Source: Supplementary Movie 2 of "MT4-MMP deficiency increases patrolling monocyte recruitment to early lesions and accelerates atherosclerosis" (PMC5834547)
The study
The authors work with mice lacking the membrane-anchored protease MT4-MMP (MMP17) and ask what this protease does in monocytes and macrophages during inflammation and atherosclerosis. Part of the work looks at how blood monocytes behave on inflamed vessel walls, and whether αM integrin (Itgam/CD11b) is involved.

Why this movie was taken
It is one of four intravital recordings (wild-type or MT4-MMP-null, each with control IgG or an αM integrin blocking antibody). This one is an MT4-MMP-null mouse given control isotype IgG. The exteriorised cremaster muscle of the anaesthetised mouse is filmed 4 h after injection of the chemokine CCL2; the paper analyses venules 25–40 µm wide. Injected labelled antibodies mark CD115 (monocytes, stated as red) and Ly6C (stated as green); the paper defines patrolling monocytes as CD115-positive, Ly6C-negative. Displayed colours may not match these exactly. Single panel; the printed clock runs 00:00 to 10:09 (apparently min:s). Scale bar 100 µm.

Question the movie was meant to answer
How do labelled monocytes behave in a CCL2-inflamed vessel when MT4-MMP is absent?

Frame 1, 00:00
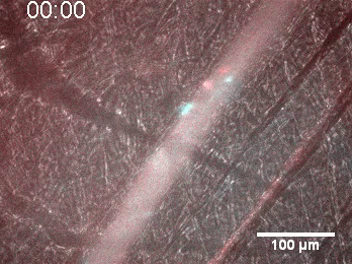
The system is a venule in living cremaster muscle, where blood leukocytes meet an endothelium inflamed by CCL2. In such venules generally, selectins slow passing leukocytes, then chemokine signals activate their integrins so they can arrest and crawl. Patrolling monocytes, CD115-positive and Ly6C-negative, survey small vessels by firm, slow crawling whose direction does not depend on blood flow; they rely mainly on LFA-1 (αLβ2) at rest, with αM integrin contributing in inflamed vessels (PMC8485030). MT4-MMP sits on the cell surface and could trim adhesion molecules, so its loss might change how well monocytes hold and crawl. Control IgG leaves αM free to work here.

Four hours after CCL2, the vessel, roughly 40 µm wide, already carries a small group of labelled cells along one stretch of wall. Two show mainly CD115 signal and are candidate patrolling monocytes. Two others give the second signal, probably Ly6C, so they may be classical monocytes or other Ly6C-bearing leukocytes; the larger one lies at the vessel margin and is slightly elongated. The diffuse glow filling the lumen is probably unbound antibody in plasma. Their position at or near the wall suggests adhesion, but one frame cannot separate arrested, crawling and passing cells, nor show flow direction.

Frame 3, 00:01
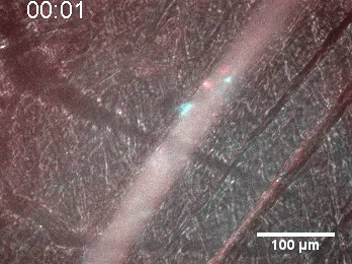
All four labelled cells keep their places on the wall over this one second, which indicates that they are held to the endothelium rather than carried by the blood. Free cells in venules of this size usually travel hundreds of micrometres per second, and typical rolling covers several to tens, yet any shift here is at most about 1–2 µm, no larger than the flicker between frames. This strengthens the earlier suggestion of adhesion for both CD115-bearing cells and both probable Ly6C-bearing cells.

The bonds are probably chemokine-activated integrins gripping endothelial ligands such as ICAM-1, so losing MT4-MMP does not prevent attachment. Firm arrest and crawling remain indistinguishable: patrolling monocytes typically crawl around 10 µm per minute, or only about 0.2 µm in this interval. The larger Ly6C-bearing cell looks slightly more angular at the vessel margin, but one second is too little to call that spreading or protrusion.

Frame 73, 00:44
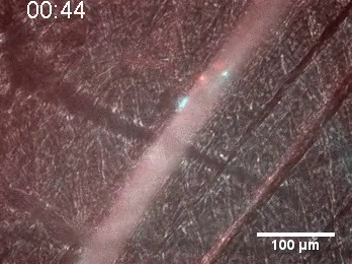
All four labelled cells stay attached to the same stretch of venule wall for 43 seconds, so none is rolling. They shift about 8 µm together, but the surrounding tissue shifts similarly, so this is muscle movement. Once that is discounted, the two Ly6C-bearing cells keep their spacing to about 1 µm, as arrested cells would. The CD115-bearing cell nearer the larger of them comes about 2–3 µm closer to it. A typical patroller would cover roughly 7 µm, so this candidate is either holding, with its outline changing, or creeping much more slowly than usual. Its integrin bonds are probably kept for long periods rather than quickly released and remade at the front.

The larger probable Ly6C-bearing cell changes more: over the second half of the interval its broad, angular outline becomes narrower and aligned with the vessel. It may be retracting one side and polarising along the wall by actin remodelling, but a focus shift could contribute. None of the four has detached, and no crossing into tissue is evident.

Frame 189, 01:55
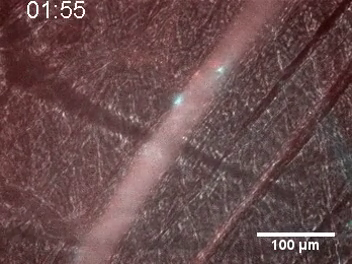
The labelled cells remain attached to the venule wall for another 71 seconds. They shift about 7–10 µm, but the muscle moves with them, and the spacing between the two probable Ly6C-bearing cells changes by only about 2 µm, so that pair behaves as arrested. The two CD115-bearing candidates each shift only about 1 µm along the wall in this interval, and only 2–3 µm since the start, both toward the larger Ly6C-bearing cell. A typical patroller would cover roughly 12 µm in 71 seconds, so these cells hold or creep very slowly. Their integrin bonds probably withstand flow with little of the front-to-rear turnover that fast crawling needs.

The CD115-bearing cell nearer the larger Ly6C-bearing cell dims gradually to a faint trace at almost the same site, while the farther one stays easier to see. This suggests bleaching, defocus or antibody internalisation rather than detachment, which would normally be abrupt. The larger Ly6C-bearing cell looks more compact, so the narrowing noted earlier has not developed into clear polarised movement; focus may again contribute.

A small pale spot appears at the opposite vessel margin beside the crossing vessel and persists, but it resembles tissue texture too closely to call a newly arrested cell.

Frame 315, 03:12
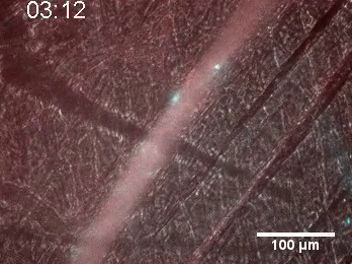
The venule now handles leukocytes in three ways: the Ly6C-bearing residents stay arrested, at least one Ly6C-bearing newcomer rolls, and a CD115-bearing candidate patroller creeps. From about 02:15 a diffuse Ly6C-bearing cell comes along the vessel, reaches the smaller resident near 02:45, and then sharpens into a spot followed almost continuously along the opposite wall past the crossing vessel until 03:12. It averages about 4–5 µm per second, far too fast for crawling and much slower than free flow, as expected for selectin bonds forming and breaking under drag, and this shows the flow direction. A second, more diffuse Ly6C-bearing cell passes at about 9 µm per second around 02:52–03:01, probably out of focus.

The CD115-bearing candidate nearer the larger resident is faint but still present. It moves about 6 µm downstream in 77 seconds while the muscle's own shift is discounted, or 4–5 µm per minute. That is slower than typical patrolling but more than the residents move, so slow crawling is the better reading. The farther CD115-bearing cell shifts by about 1 µm.

The two Ly6C-bearing residents change spacing by only about 1–2 µm, so their integrin-type hold, probably downstream of chemokine signalling, persists without MT4-MMP.

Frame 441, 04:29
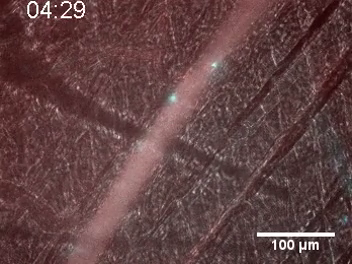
The rolling cell stays on the wall without arresting, while the two Ly6C-bearing residents keep their grip. The Ly6C-bearing spot seen at 03:12 continues along the same wall and lies about 60 µm farther on near 03:25, roughly 5 µm per second, so it is one cell in a steady roll. Selectin bonds are probably forming and breaking as blood pushes it on. It is then lost near the end of the filmed segment, though detachment is possible.

The CD115-bearing candidates remain as faint, blurred patches on the wall between the residents. The one nearer the larger resident shifts about 3 µm farther downstream in 77 seconds, and the other probably about 6 µm, while the tissue and the residents shift much less. Both therefore seem to creep with the flow at 2–5 µm per minute, although the second is less certain because it lies close to the smaller resident's signal.

The residents' spacing changes by only about 1–2 µm, so their probable integrin anchorage lasts beyond four minutes without MT4-MMP. The larger one goes from elongated to compact and rounder by 03:37 and stays so, suggesting that it has drawn in its ends rather than begun crawling, unless focus changed. Neither enters the tissue.

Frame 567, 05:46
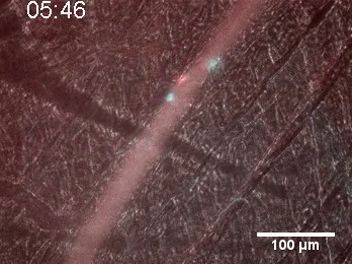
A CD115-dominant cell now rolls in, showing that Ly6C-low monocytes also tether to this wall without MT4-MMP. Between 04:42 and 04:54 it travels downstream at about 8–12 µm per second, passes the smaller Ly6C-bearing resident and is lost just beyond it. It may have detached or left focus; the CD115 signal at the candidate patroller's site does not step up as it fades, so there is no sign that it stopped there.

The CD115-bearing candidate upstream of the larger resident becomes distinct again from about 05:13. Its faint signal was already at this place before, which makes a return to focus likelier than a new arrival. It keeps creeping downstream, about 4 µm over the 77 seconds, and ends about 28 µm from the larger resident. That is roughly 3 µm per minute, slow crawling rather than complete arrest.

The larger Ly6C-bearing cell stays compact, moving almost only with the muscle. Between 04:54 and 05:08 the smaller one changes from a tight spot to a diffuse patch about 20 µm wide, extending outward. Spreading is possible, but focus changes around then and a neighbouring glow already lay there, so I would not infer transmigration. Integrin-type anchorage probably continues without MT4-MMP.

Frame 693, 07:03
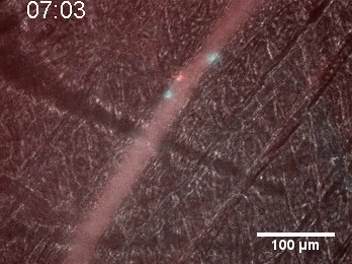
The CD115-bearing candidate patroller keeps creeping slowly along the wall, without the pace of a typical patroller. Relative to the tissue it moves about 2–3 µm downstream in 77 seconds; its gap to the larger Ly6C-bearing resident stays near 28 µm because that resident also slips about 2 µm. A patroller crawling at the typical rate would cover roughly 13 µm. Its outline shortens from a streak along the wall to a compact spot by about 06:24, so it may have drawn in its ends, though focus could contribute. Integrin bonds are probably released and renewed at the front only slowly.

The smaller Ly6C-bearing cell draws back from a diffuse patch to a brighter centre with a fainter fringe. That weakens spreading as the explanation for its earlier broadening and favours defocus, and it gives no sign of exit into tissue. The two Ly6C-bearing residents change spacing by about 3 µm.

Very faint signals also pass downstream at about 9 µm per second, one mainly Ly6C around 06:00–06:10 and one mainly CD115 around 06:15–06:25. They are probably rolling cells out of focus, so recruitment seems to continue without adding a lasting cell. Whether loss of MT4-MMP favours slow holding over crawling needs the wild-type movie.

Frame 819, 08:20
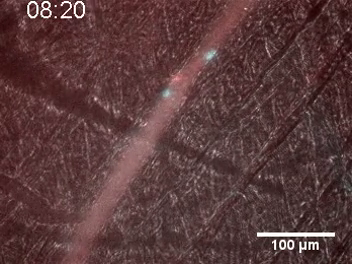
The two Ly6C-bearing residents stay anchored for another 77 seconds, so their adhesion now looks durable; they keep their spacing to within about 2–3 µm while the muscle shifts around them.

The CD115-bearing candidate patroller is not fixed. Its gap to the larger Ly6C-bearing cell narrows from about 28 to 23 µm, and relative to the tissue it moves about 4 µm downstream. At roughly 3 µm per minute, this continues the earlier creep, well below typical patrolling. Its signal lengthens again along the wall from about 07:54. Repeated lengthening and shortening with a small net advance fits slow, firmly attached crawling, though the sharper vessel edge shows that focus has changed too.

A faint Ly6C-bearing cell meanwhile rolls past the residents between about 07:41 and 08:05, covering nearly 190 µm at about 8 µm per second without stopping. Selectin bonds probably carry it while the residents' integrins hold, so nearby cells on the same wall differ in how firmly they engage.

If MT4-MMP normally trims αM, its loss could leave more integrin holding these cells, but only the αM-blocked movie can test that. No exit into tissue is evident.

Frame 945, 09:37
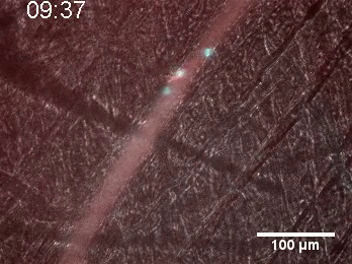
A new leukocyte rolls in on the inflamed wall, so recruitment continues while the older cells keep their places. It enters from upstream at about 09:27 as a blurred glow, passes the smaller Ly6C-bearing resident around 09:32, and by 09:37 lies directly upstream of the CD115-bearing candidate patroller, about 27 µm from the larger resident. It covers the last 100 µm at roughly 10–13 µm per second, which fits rolling on selectin bonds rather than capture from free flow at this spot. It carries both signals, which would fit a classical monocyte (CD115-positive, Ly6C-positive), although overlap with its neighbour's CD115 signal could mimic this. The neighbour's streak persists beside it, which argues against that cell simply having brightened.

The candidate patroller now almost pauses: it moves only about 1 µm downstream between 08:20 and 09:16, and its gap to the larger resident stays near 21–23 µm. Slow creeping with pauses is therefore a better description than steady travel. The two Ly6C-bearing residents keep their spacing within about 2–3 µm, and the smaller is compact again, which further favours defocus over spreading.

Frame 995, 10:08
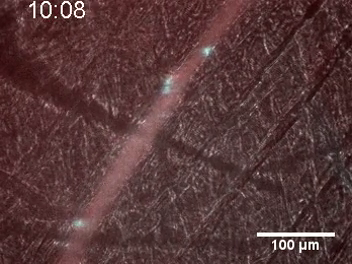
Two newcomers now take different paths: the first rolls on downstream, while a second rolls in and stops beside the larger Ly6C-bearing resident. The first covers about 235 µm in 31 s, passing that resident on the same wall. Its speed falls from about 10 to 5 µm per second or less near the crossing vessel, then rises back to about 10, as expected when selectin bonds form and break irregularly under drag, perhaps with local changes in flow. Both signals travel with it, so overlap with its neighbour does not explain them; a CD115-positive, Ly6C-positive classical monocyte is the better reading, although strong Ly6C label could partly show in both.

The second, mainly Ly6C-bearing, enters from upstream at about 09:51 and rolls at roughly 15 µm per second past the smaller resident. It slows, reaches a place about 10 µm upstream of the larger resident by 10:01, and keeps that gap to 10:08. Its sharp stop after rolling is what integrin activation by surface chemokine would produce, though a snag on the residents is possible and seven seconds is short for firm arrest.

The two older Ly6C-bearing cells keep their spacing, and the CD115 streak stays beside them with no clear further advance. Rolling, capture and durable holding therefore all occur without MT4-MMP.

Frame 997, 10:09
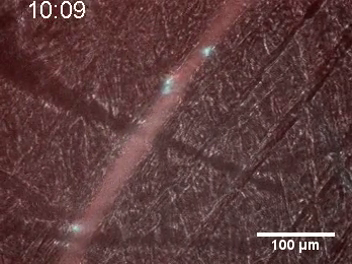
The first newcomer, probably a classical monocyte, is still rolling in the last frame, while the resident cells and the second newcomer hold their ground upstream. The roller moves about 7 µm farther downstream along the same wall, or roughly 7–12 µm per second given the one-second clock, which matches its earlier pace. That steady travel suggests that selectin bonds still carry it and that its integrins have not engaged firmly enough to stop it before it nears the end of the filmed segment.

The two older Ly6C-bearing cells do not shift measurably. The second newcomer keeps its roughly 10 µm gap from the larger one, so it has now stayed put for about eight seconds after rolling in, probably on integrin bonds; whether it would remain cannot be told.

Over ten minutes, cells without MT4-MMP roll, stop and stay arrested, and CD115-bearing candidates creep slowly along the wall, with no exit into tissue. Whether αM provides the hold needs the antibody-blocked recordings, compared with wild-type.

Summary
Leukocytes meet a CCL2-inflamed venule by weak, reversible bonds, probably selectins, which let them roll, or by firmer hold, probably through integrins. At 00:00 the venule carries two probable Ly6C-bearing cells and two CD115-bearing candidate patrollers. The Ly6C-bearing pair holds to 10:09. Their spacing changes little in any one interval but grows by about 4–8 µm overall, so muscle stretch or creeping below 1 µm per minute are both possible.

The CD115-bearing cell nearer the larger resident never leaves: it dims, probably through focus, but can be followed as it creeps downstream. Relative to the tissue it advances about 24 µm by 09:16, mostly at 1–5 µm per minute with near-pauses, and its gap to the larger resident falls from about 42 to 21 µm. The second CD115-bearing cell probably creeps about 18 µm the same way, less certainly.

Other cells roll at about 4–15 µm per second: a Ly6C-bearing one at 02:15–03:26, a CD115-dominant one at 04:42–04:54, a faint Ly6C-bearing one at 07:41–08:05, and a probable classical monocyte, carrying both signals, at 09:27–10:09. Another Ly6C-bearing cell rolls in at 09:51 and stops beside the larger resident at about 10:01. No exit into tissue is evident.

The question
The movie answers partly. Without MT4-MMP, labelled cells can still roll, be captured (10:01) and stay adherent for ten minutes. One CD115-bearing candidate patroller clearly crawls, at about 2–3 µm per minute on average and with the flow, and a second probably does. That is slower than the roughly 10 µm per minute reported for patrollers in uninflamed cremaster (PMC8485030), but patrolling elsewhere also slows and lasts longer after inflammatory stimulation (PMC5742122). In the wild-type companion movie, one CD115-bearing cell crawls at about 7 µm per minute over six minutes, while another creeps at only about 1 µm per minute. Slow creeping is therefore not peculiar to cells lacking MT4-MMP.

One venule cannot show whether losing MT4-MMP increases adhesion or changes crawling, or whether αM is responsible; that needs counts and tracks from many venules in all four conditions.

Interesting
First, the residents cluster on one short stretch, and a rolling Ly6C-bearing cell stops about 10 µm from the larger one at about 10:01. Local ICAM-1 or chemokine, or capture by adherent cells, could create a hotspot. My confidence is moderate for the stop and low for the cause, as this is one cell held for eight seconds. Mapping these ligands and arrest sites, then blocking PSGL-1 or L-selectin, would test it.

Second, Ly6C-bearing cells roll past places where others hold, so cells may differ in integrin activation or in identity; Ly6C also occurs on other leukocytes. The two behaviours are clear, their cause is not. A neutrophil marker, CCR2 blockade and an active-integrin reporter would help.

Third, the CD115-bearing candidates creep downstream while the Ly6C-bearing residents beside them barely move. They may turn their integrin bonds over slowly, or be dragged slowly by flow. Confidence is good for the motion of the nearer cell and low for the mechanism. Sharper imaging of cell fronts, αM or αL blockade during filming, and brief changes of flow would separate these.

Fourth, the glowing lumen narrows from roughly 41 to 28 µm between 00:00 and 10:09. This could reflect falling venular pressure or tissue stretch, which would alter shear on adherent cells. Confidence is low because the edge also sharpens with focus. Plasma dextran, z-stacks and flow measurements would separate these.

